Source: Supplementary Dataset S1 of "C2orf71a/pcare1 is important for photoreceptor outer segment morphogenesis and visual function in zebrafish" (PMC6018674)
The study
The authors used CRISPR/Cas9 to make a zebrafish line with a 29-bp deletion in pcare1, a zebrafish counterpart of the human retinal disease gene PCARE (C2orf71). They compare retinal structure and vision in mutants and strain-matched wild-type fish.

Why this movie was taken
It appears to be a recording from the optokinetic response test, though its caption does not say so. A 5-day-old larva is mounted upright in 3% methylcellulose in a small Petri dish inside a rotating drum lined with black and white vertical stripes, and its eyes are watched from above through a stereomicroscope. The stated protocol is 30 s counterclockwise rotation, 10 s rest, 30 s clockwise rotation; how this maps onto the movie is not stated. Genotype is not given: one of two such files, it may be wild type or pcare1 mutant. Single panel, no fluorescent marker; colours are those of the larva and lighting. The printed clock runs from 00:00:00 to 00:02:50, read as 2 min 50 s. No scale bar.

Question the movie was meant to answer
Do the larva's eyes move during the recording, and if so when, how often and in which direction?

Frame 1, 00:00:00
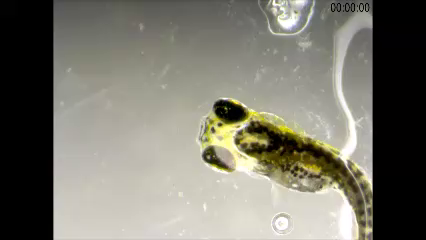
The system is the larva's visual reflex for holding a moving scene steady. Photoreceptors, mostly cones driving vision at this age, capture light in stacked outer-segment membranes and signal through bipolar and ganglion cells. In zebrafish, the pretectum reads the direction of whole-field motion and drives the oculomotor and abducens motor neurons, whose extraocular muscles turn both eyes slowly with the stripes, then snap them back in a fast reset. PCARE is known from other work to act at the photoreceptor cilium, where actin-dependent growth forms new outer-segment discs, so its loss could weaken the input. The drum tests the whole chain, so a weak response alone would not locate the fault.

At clock zero the larva lies with its trunk bent, rolled enough to expose one flank and its belly. Both eyes are well formed and darkly pigmented, mainly by the retinal pigment epithelium, and their long axes lie roughly parallel to each other and along the head. The pale patch on the more exposed eye is probably surface sheen from reflective iridophores or lighting, not pigment loss. This is a starting eye position only: one frame cannot show movement, the stripes are out of view, and normal-looking pigmentation says nothing about genotype or photoreceptor function.

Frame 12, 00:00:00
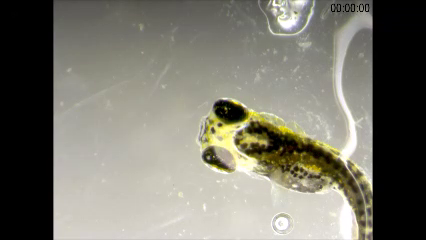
The oculomotor system holds both eyes where they were: each eye's long axis keeps the same angle to the head, and the dark pigment spots between the eyes stay fixed beside them. The trunk and tail are still too, with no swimming or struggling, so the head is a steady reference for judging later eye turns.

This stillness says little about vision. The clock still reads zero, so less than a second has passed. In other zebrafish larvae, slow tracking turns the eyes only a few degrees in that time, close to what can be resolved here. A typical reset saccade is larger and leaves a clear change in eye angle, and none is seen. Probably the drum has not started, or the pretectal motion signal has not yet built up enough drive to the eye muscles. A weak retinal input would look the same at this point.

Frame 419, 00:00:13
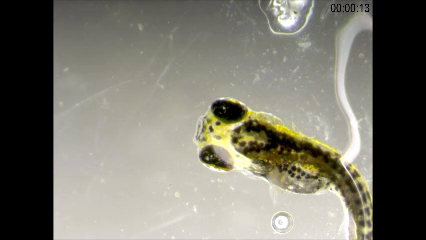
The oculomotor system holds gaze for about 12.5 seconds, then starts turning both eyes slowly. Until then each eye keeps its angle to the head within about 3 degrees, with no saccade. From about 12.8 s both turn counterclockwise as seen from above, without a jump: by 14 seconds the less exposed eye has swung nasalward by roughly 10 degrees and the exposed eye temporalward by about 5. The head has slid slightly forward without rotating by even a degree, and the trunk and nearby particles shift the same way, so the larva is probably being carried passively in the soft methylcellulose rather than swimming.

A turn of several degrees per second, shared by both eyes, is too slow for a saccade and is what the start of optokinetic tracking should look like, with the pretectum driving the less exposed eye's medial rectus and the exposed eye's lateral rectus. In other larvae of this age tracking usually begins within about a second of motion, so the long hold probably means the drum was still. Spontaneous drift remains possible; a fast reset in the opposite direction would argue against it. Genotype is not revealed.

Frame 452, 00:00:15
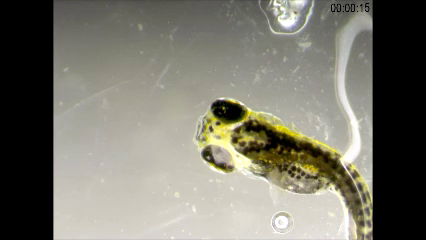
The larva finishes its first counterclockwise slow turn and makes its first fast movement. Until about 14.7 s both eyes keep turning, the less exposed eye reaching roughly 13 degrees from its starting gaze and the exposed eye roughly 8–10. Then, within about 0.3 s, both flick clockwise: the exposed eye nasalward by roughly 10–13 degrees and the other temporalward by about 7. The head stays still, so eye muscles drove it. The exposed eye's pale patch spreads briefly with the flick, suggesting that its reflective iridophores meet the light at a new angle, perhaps with some roll.

A fast movement of both eyes against the preceding slow turn has the form of an optokinetic fast phase; in other larvae, conjugate saccades opposite to whole-field motion recentre the eyes (PMC7618497). Brainstem burst neurons probably excite the exposed eye's medial rectus and the other's lateral rectus. One slow-fast pair could still be a chance saccade after a drift, and the stripes are out of view, so the movement proves a working motor pathway but not yet vision.

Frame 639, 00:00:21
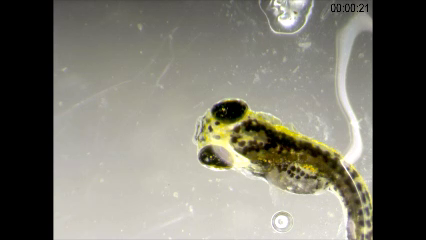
The larva resumes its slow counterclockwise turn straight after the 15-second flick, as expected of optokinetic tracking. Over about six seconds the exposed eye swings temporalward and the other nasalward, each by roughly 25 degrees (about 4 degrees per second), with no backward jump. The head stays still, so the eyes are turning within it. The direction matches the protocol's first drum rotation, although the stripes remain unseen.

Probably, pretectal motion signals drive abducens neurons to the exposed eye's lateral rectus, while internuclear neurons recruit the other eye's medial rectus. Passive drift back to rest after the flick is less likely, because the less exposed eye turns well past the gaze it held both before and just after the flick, and at a nearly steady speed.

The slow-fast-slow order now fits nystagmus better than a chance saccade. If the drum is turning, the retina is supplying usable motion signals, but that does not establish genotype.

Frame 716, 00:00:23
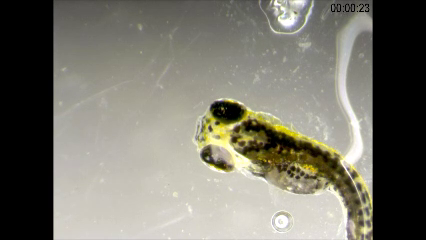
The larva keeps tracking and then makes a second fast reset, so the slow-fast cycle repeats. For about two more seconds both eyes continue counterclockwise at roughly 3 degrees per second, only a little slower than before, ending 6–7 degrees further on. Then, near 23.5 s and within about 0.3 s, both flick clockwise: the exposed eye nasalward and the other temporalward, each by roughly 15–20 degrees. The head stays still.

Probably, brainstem burst neurons fire once the eyes are far off centre, driving the exposed eye's medial rectus and the other eye's lateral rectus while their antagonists relax. This returns the eyes to a position from which they can track again.

The exposed eye's pale patch spreads as it did at 15 seconds, and the direction matches, which strengthens the reading of that jump as a fast phase. Tracking that hardly slows before the reset argues against eyes merely settling at rest; renewed counterclockwise turning would support this.

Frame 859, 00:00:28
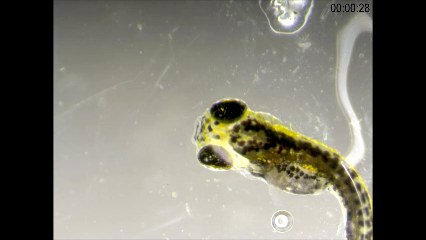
The larva tracks counterclockwise again, starting a new slow phase, as the optokinetic reading predicted. Over about five seconds the exposed eye swings temporalward by roughly 12 degrees and the other nasalward by roughly 15, with no fast reset and the head still. The exposed eye makes most of its turn in the first two seconds and then slows, while the other keeps turning at about 3 degrees per second.

Probably, after the burst neurons fell silent, pretectal motion signals again drove the exposed eye's lateral rectus and the other's medial rectus. The repeated slow-fast order makes a chance spontaneous saccade less likely, and favours usable motion vision in this larva. A leaky brainstem integrator could let eyes drift back after a saccade, slowing as they near rest; the exposed eye's early slowing leaves that open, but the other eye's steady turn fits it poorly. A reversal matching the drum's would help exclude it.

The pale patch shrinks as the eye turns back, so it follows eye angle in part; it had also shrunk slowly while gaze was still, so changing light or body roll probably contributes.

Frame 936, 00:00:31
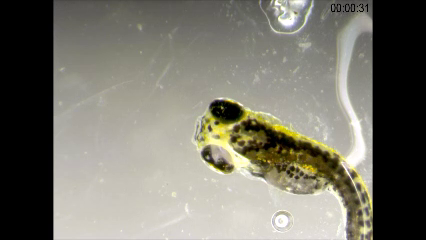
The larva makes another fast reset, its third clockwise flick. For about two seconds before it the exposed eye nearly holds the end of its counterclockwise turn, but the other eye goes on nasalward at roughly 3 degrees per second, so tracking has not stopped. Then, between about 30.6 and 31.2 s, both flick clockwise by roughly 25 degrees, the exposed eye nasalward and the other temporalward. The head stays still, so brainstem bursts to the same pair of muscles probably drove the turn.

All three fast movements, near 15, 23.5 and 31 seconds, are clockwise and about eight seconds apart. In other larvae, spontaneous saccades usually alternate left and right, so this one-sided rhythm strengthens the optokinetic reading and suggests usable motion vision.

The exposed eye's earlier slowing may reflect elastic pull on a turned eye, weaker drive to its lateral rectus, or an oblique view of a rolled eye that hides part of its rotation. Genotype remains open.

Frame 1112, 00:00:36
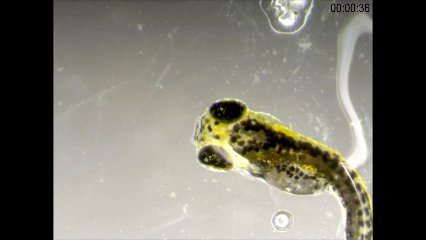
The larva enters another counterclockwise slow phase, so the slow-fast cycle has renewed itself after the 31-second reset. Over about five and a half seconds both eyes turn smoothly together, the exposed eye temporalward and the other nasalward, each by roughly 20 degrees, with no fast flick and head and trunk still. The average is close to 4 degrees per second; the turn loses some speed toward the end, more in the exposed eye, but does not stop.

Pretectal motion signals are probably again driving the exposed eye's lateral rectus and the other's medial rectus. The gradual slowing could mean that elastic pull increasingly opposes this drive, or that the stripes are slowing. Relaxation through a leaky integrator fits less well: the less exposed eye ends roughly 30 degrees counterclockwise of the gaze it held before tracking began, if that gaze was near rest. Repeated one-way tracking strengthens the case for usable motion vision; direction reversal and genotype remain untested.

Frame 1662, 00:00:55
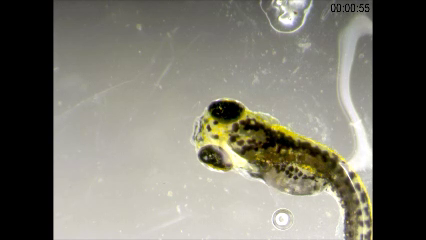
The oculomotor system stops cycling, holds gaze for about 11 seconds, then turns both eyes slowly clockwise. The counterclockwise turn dies away between 37 and 40 seconds with no further reset. From about 40 to 51.5 s the eyes stay near the end of that turn, easing back clockwise by only 5 degrees or so. From about 51.7 s both turn clockwise at roughly 5 degrees per second, so that by 55.3 s the less exposed eye has swung temporalward by roughly 20 degrees and the exposed eye nasalward by roughly 14, with the head steady.

Motion drive probably fell as the drum stopped, leaving the brainstem integrator, helped by sight of stationary stripes, to hold the eyes; the slight easing fits a small leak or a weak after-effect of tracking.

The clockwise turn is too slow and long for a saccade, and every earlier clockwise movement in tracking was a flick. It begins 39 seconds after the first counterclockwise turn, close to the protocol's 30 s rotation plus 10 s rest, so it is probably tracking of a reversed drum. Counterclockwise resets would settle it.

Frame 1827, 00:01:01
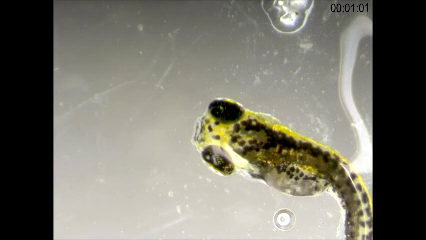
The larva makes its first counterclockwise reset and then tracks clockwise again, so both phases of the reflex have reversed. Near 55.5 s and within about 0.6 s, the less exposed eye jumps nasalward by roughly 24 degrees and the exposed eye temporalward by roughly 10–15. Both then turn slowly clockwise for about five seconds at close to 5 degrees per second, the exposed eye nasalward by 15–20 degrees and the other temporalward by more than 20, with the head still.

Burst neurons probably now excite the exposed eye's lateral rectus and the other's medial rectus. Between bursts, the pretectum's clockwise-motion signals probably drive abducens neurons to the less exposed eye's lateral rectus, while internuclear neurons recruit the exposed eye's medial rectus.

Drift to one rest position cannot easily explain slow turns that now run the other way and recur after a reset. This strongly favours optokinetic tracking of a reversed drum, hence usable motion vision, although the stripes stay unseen. Genotype stays open.

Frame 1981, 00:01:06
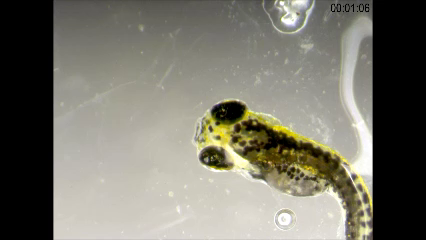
The larva continues its reversed nystagmus, with two more counterclockwise fast resets around a slow clockwise turn. Just after 61 seconds both eyes jump counterclockwise within about 0.3 s, the less exposed eye nasalward by roughly 22 degrees and the exposed eye temporalward by roughly 15–18. Both then turn slowly clockwise for about four and a half seconds, the less exposed eye at about 5 degrees per second, before another jump near 66 seconds carries each back by roughly 20 degrees. The head stays still.

Burst neurons probably excite the exposed eye's lateral rectus and the other's medial rectus, while pretectal clockwise-motion signals drive the opposite pair between resets. Resets near 55.5, 61 and 66 seconds already form a regular series, each after a similar turn, as expected if eccentric gaze triggers them.

Integrator drift toward one rest position poorly explains slow phases that reversed along with their resets. This strongly favours optokinetic tracking, hence usable motion vision, although the stripes stay unseen. It does not reveal genotype, since a mutant could retain a weaker response.

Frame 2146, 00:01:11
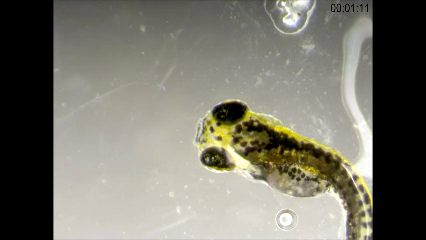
The larva completes another reversed nystagmus cycle, so its clockwise tracking is now rhythmic. For nearly five seconds both eyes turn smoothly clockwise, the exposed eye nasalward and the other temporalward, each by roughly 20–24 degrees. Then, near 71 seconds and within about 0.6 s, both jump counterclockwise to about where they started, and the exposed eye's pale patch shrinks with the jump. The head stays still within the field.

Resets near 55.5, 61, 66 and 71 seconds come about five seconds apart, against eight during counterclockwise tracking. The less exposed eye keeps about 5 degrees per second right up to the reset, faster than the 3–4 of the counterclockwise turns, while the exposed eye slows late in the turn. Stronger pretectal motion drive would bring the eyes to the burst neurons' trigger angle sooner. The drum may be turning faster, or the rolled head may give this direction a clearer view of the stripes. Uninterrupted turning also argues against drift to a resting position. One larva cannot show whether this response is reduced by genotype.

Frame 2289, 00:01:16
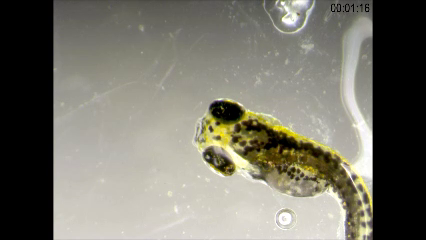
The larva runs another clockwise slow phase, and the two eyes differ in how they finish it. Over nearly five seconds the exposed eye swings nasalward and the other temporalward, each by roughly 20 degrees, with no backward flick and the head steady. The less exposed eye turns at about 5 degrees per second throughout, whereas the exposed eye makes most of its turn in the first two to three seconds and then creeps.

Pretectal clockwise-motion signals are probably still driving the exposed eye's medial rectus and the other eye's lateral rectus. Because one eye does not slow, a general loss of motion drive, integrator leak or slower stripes fits poorly. The exposed eye may meet more elastic pull or weaker muscle drive far nasalward, or its oblique view may hide the last part of its rotation.

The five-second rhythm puts the next counterclockwise reset at about now, yet the burst neurons have not visibly fired. Continued one-way turning still supports usable motion vision, without revealing genotype.

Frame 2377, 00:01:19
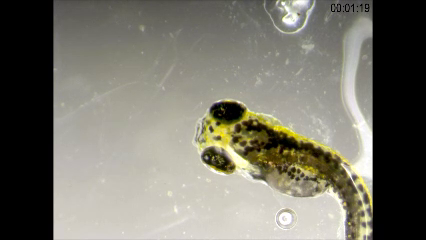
The larva makes the reset the five-second rhythm predicted, then tracks clockwise again. Near 76.5 s and within about 0.3 s, both eyes jump counterclockwise by roughly 20 degrees, the exposed eye temporalward and the other nasalward. Over the next 2.5 seconds both turn slowly back, the exposed eye by roughly 10–20 degrees and the other by about 11, with the head still.

Resets near 55.5, 61, 66, 71 and 76.5 seconds now form a regular series. The less exposed eye was back at nearly the same angle before each one, so the burst trigger probably depends on how far off centre the eyes are, or on time since the last reset.

Both eyes seem nearly still for about half a second after the jump, then pick up speed. Relaxation through a leaky integrator should be fastest at the start, so this favours renewed pretectal motion drive, although the difference is close to what can be resolved. Usable motion vision remains the best reading; genotype stays open.

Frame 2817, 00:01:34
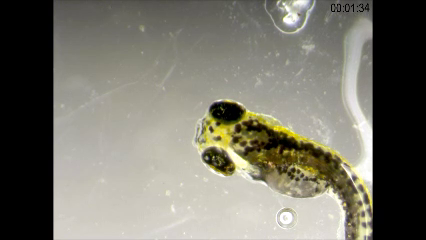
The oculomotor system stops cycling, holds gaze, and then reverses again. After 79 seconds both eyes turn 7–8 degrees further clockwise until about 80.5 s, then hold for some 10.5 seconds within 2–3 degrees, with the head still. The resets due near 82 and 87 seconds do not come. From about 91.2 s both turn slowly counterclockwise by a few degrees; near 92.7 s a small clockwise flick of 5–8 degrees moves both; then the counterclockwise turn resumes.

Probably the drum stopped near 80.5 s, so pretectal motion drive ended and the brainstem integrator, helped by sight of stationary stripes, held the eye muscles' tone. Clockwise tracking lasted about 29 seconds and the hold about 10, close to the protocol's 30 and 10, so fatigue is not needed. Renewed motion of the first direction probably restarts the exposed eye's lateral rectus and the other's medial rectus, with a burst resetting them.

The eyes held well clockwise of their 40–51 second hold, so neither hold marks a fixed resting position. Genotype stays open.

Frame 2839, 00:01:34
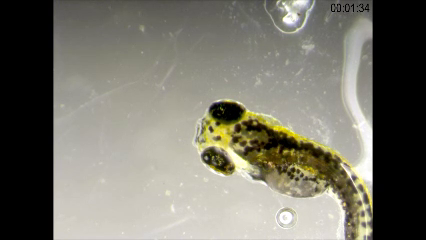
The larva is in the early part of a counterclockwise slow phase, and little happens in this fraction of a second. Both eyes turn by only about 1–3 degrees in 0.7 s, the less exposed eye nasalward and the exposed eye temporalward, with the head still and no flick. The sheen on the exposed eye changes only slightly, which this turn can explain without a separate roll.

The movement alone is close to what can be resolved, but it continues the turn that resumed after the small reset near 92.7 s, so it is probably tracking: pretectal counterclockwise-motion signals driving the exposed eye's lateral rectus and the other eye's medial rectus. A leaky integrator letting the eyes slip back from their clockwise hold could look the same over so short a time. A turn that carries on well beyond the earlier gaze, followed by clockwise resets, would favour tracking. It says nothing new about genotype.

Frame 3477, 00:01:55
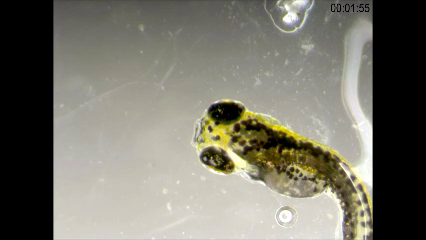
The larva runs a full second bout of counterclockwise nystagmus. Both eyes turn slowly counterclockwise, the exposed eye temporalward and the other nasalward, and three clockwise flicks interrupt them near 99, 107.7 and 113 seconds. Each flick takes about 0.3 s and moves each eye by roughly 12–19 degrees. The slow turns run at about 3–4 degrees per second up to 99 seconds and at roughly 2–3 after it. The head and trunk stay still, so paired lateral and medial recti drive this.

The pretectum is probably again signalling counterclockwise motion, with burst neurons resetting the eyes. One-way slow turns with opposite flicks rule out simple alternating spontaneous saccades as the main explanation. Return of the response after the gaze hold fits a restarted drum, about 79 seconds after the first counterclockwise turn, as two 40-second protocol steps would predict.

The slower turns could mean adaptation, since slow-phase velocity falls during sustained optokinetic stimulation in other 5-day larvae (PMC6910917), or a slower drum. Genotype stays open.

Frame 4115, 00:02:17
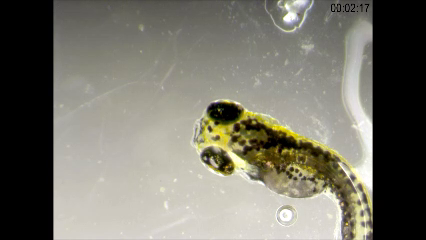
The larva ends its counterclockwise bout, holds gaze, and reverses to clockwise tracking once more. The slow counterclockwise turn runs until a clockwise flick near 119.4 s moves each eye by roughly 10–13 degrees, the exposed eye's pale patch flaring briefly. No counterclockwise tracking of both eyes follows: from about 120 to 131 seconds the eyes shift slowly by a few degrees, if anything both temporalward. From about 131.5 s both turn clockwise at 3–4 degrees per second; near 133.5 s a counterclockwise flick carries the less exposed eye nasalward by roughly 16 degrees and the exposed eye temporalward by about 10, and slow clockwise turning resumes. The head stays still.

Probably the drum stopped near 119–120 seconds and restarted clockwise near 131, the protocol's pause and reversal. A slow drift in opposite senses in the two eyes is not tracking; it fits relaxation while the integrator holds gaze. A second reversal of slow and fast phases together makes spontaneous saccades an unlikely cause and repeats the evidence for usable motion vision. Genotype stays open.

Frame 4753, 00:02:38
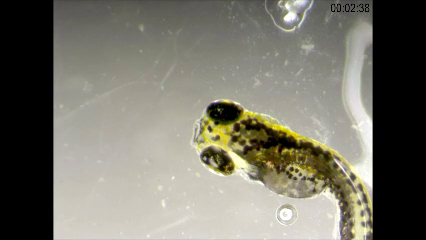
The larva keeps up clockwise nystagmus. Slow clockwise turns, the exposed eye nasalward and the other temporalward, run at roughly 2–3.5 degrees per second and are cut by counterclockwise flicks near 138.8, 143.7, 149.7 and 155.7 seconds. The flicks move the less exposed eye nasalward by 11–17 degrees and the exposed eye temporalward by 7–13, each within about 0.3–0.6 s. The head stays still, so horizontal eye muscles drive this.

Pretectal clockwise-motion signals probably drive the slow turns and burst neurons the resets, as in the first clockwise bout. Resets again come five to six seconds apart, but each turn covers less angle, about 15 degrees against 20–25 before, and at a lower speed. If the drum speed is unchanged, the reflex is following less of the motion; adaptation, tiring or waning arousal could do this.

The one-sided order of slow turns and opposite flicks does not fit alternating spontaneous saccades. It confirms that the response followed a second reversal, and so supports usable motion vision; genotype stays open.

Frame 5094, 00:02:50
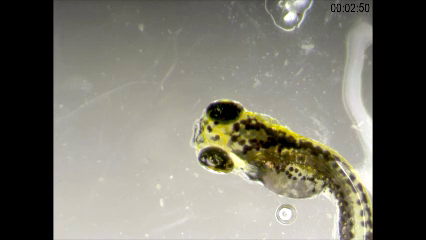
The larva finishes its clockwise slow phase, makes one last reset, then holds its gaze to the end of the recording. Until about 160.9 s both eyes turn a few degrees further clockwise. Near 161 seconds both flick counterclockwise, the less exposed eye nasalward by roughly 14 degrees and the exposed eye temporalward by about 9. For the remaining nine seconds the exposed eye keeps its angle, while the other eases clockwise by about 5 degrees, at well under 1 degree per second; the head stays still.

The flick took no more than about 0.6 s, so burst neurons probably excited the exposed eye's lateral rectus and the other's medial rectus. The tracking that followed every earlier counterclockwise reset does not return, so motion drive has probably ended and the brainstem integrator is holding the eyes, with a slight leak. The clockwise bout lasted about 30 seconds, so a stopped drum explains the ending without tiring.

Across the movie, two clockwise bouts and two counterclockwise bouts, each with opposite resets, are good evidence for usable motion vision; genotype stays open.

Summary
The larva stabilises gaze through a loop from retina to eye muscles. Photoreceptors drive ganglion cells, the pretectum reads whole-field motion, and oculomotor and abducens neurons turn the eyes slowly until brainstem burst neurons flick them back. These neural steps are known from other work; the movie shows only their output.

Gaze held steady until about 12.8 s. Four bouts of nystagmus followed, separated by holds of about 10–12 s. Both eyes turned slowly counterclockwise from 12.8 to about 40 s, clockwise from 51.7 to 80.5 s, counterclockwise from 91.2 to about 119.5 s, and clockwise from about 131 to 161 s. Fast resets in the opposite direction cut each bout. Gaze then held to 170 s. The head rotated by only about one degree overall, so eye muscles drove these turns.

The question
Yes, the eyes move, and both move together. Nineteen fast resets are resolved: three clockwise (15, 23.5 and 31 s), five counterclockwise (55.5, 61, 66, 71 and 76.5 s), five clockwise (92.7, 99, 107.7, 113 and 119.4 s) and six counterclockwise (133.5, 138.8, 143.7, 149.7, 155.7 and 161 s). Slow turns ran at about 3–5 degrees per second in the first two bouts and 2–4 in the last two. The bouts start about 40 s apart, matching a 30 s rotation and 10 s rest in alternating directions. Repeated reversal of both phases strongly favours optokinetic tracking and usable motion vision, though the stripes are unseen. In the paper's other recording, slow turns of 10 degrees or less, mainly in one eye, begin near 12 and 92 s, but no regular resets appear; the shared timing supports an outside drive. This larva therefore responds much more strongly than that one, but neither file is labelled, so genotype cannot be judged.

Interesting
Resets came about eight, then seven, seconds apart in the two counterclockwise bouts, but five to five and a half in the clockwise bouts. Direction-dependent motion drive, roll of the body or unequal drum speed could explain this. The difference repeats, its cause is unknown. Upright remounting, a logged drum speed and swapped direction order would separate these.

Slow turns were slower, and most resets smaller, in the second pair of bouts. Sensory adaptation is one candidate, since slow-phase velocity falls during sustained stimulation in other 5-day larvae (PMC6910917); tiring photoreceptor input or a slower drum are others. The decline is clear, its cause open. Synchronised stripe recording and longer rests between bouts would test these.

The exposed eye often slowed late in a turn while its partner kept going. Unequal visual input, muscle action, or an oblique view that hides part of the rotation could do this. The difference is moderately certain. High-speed three-dimensional eye tracking with each eye stimulated separately could distinguish them.

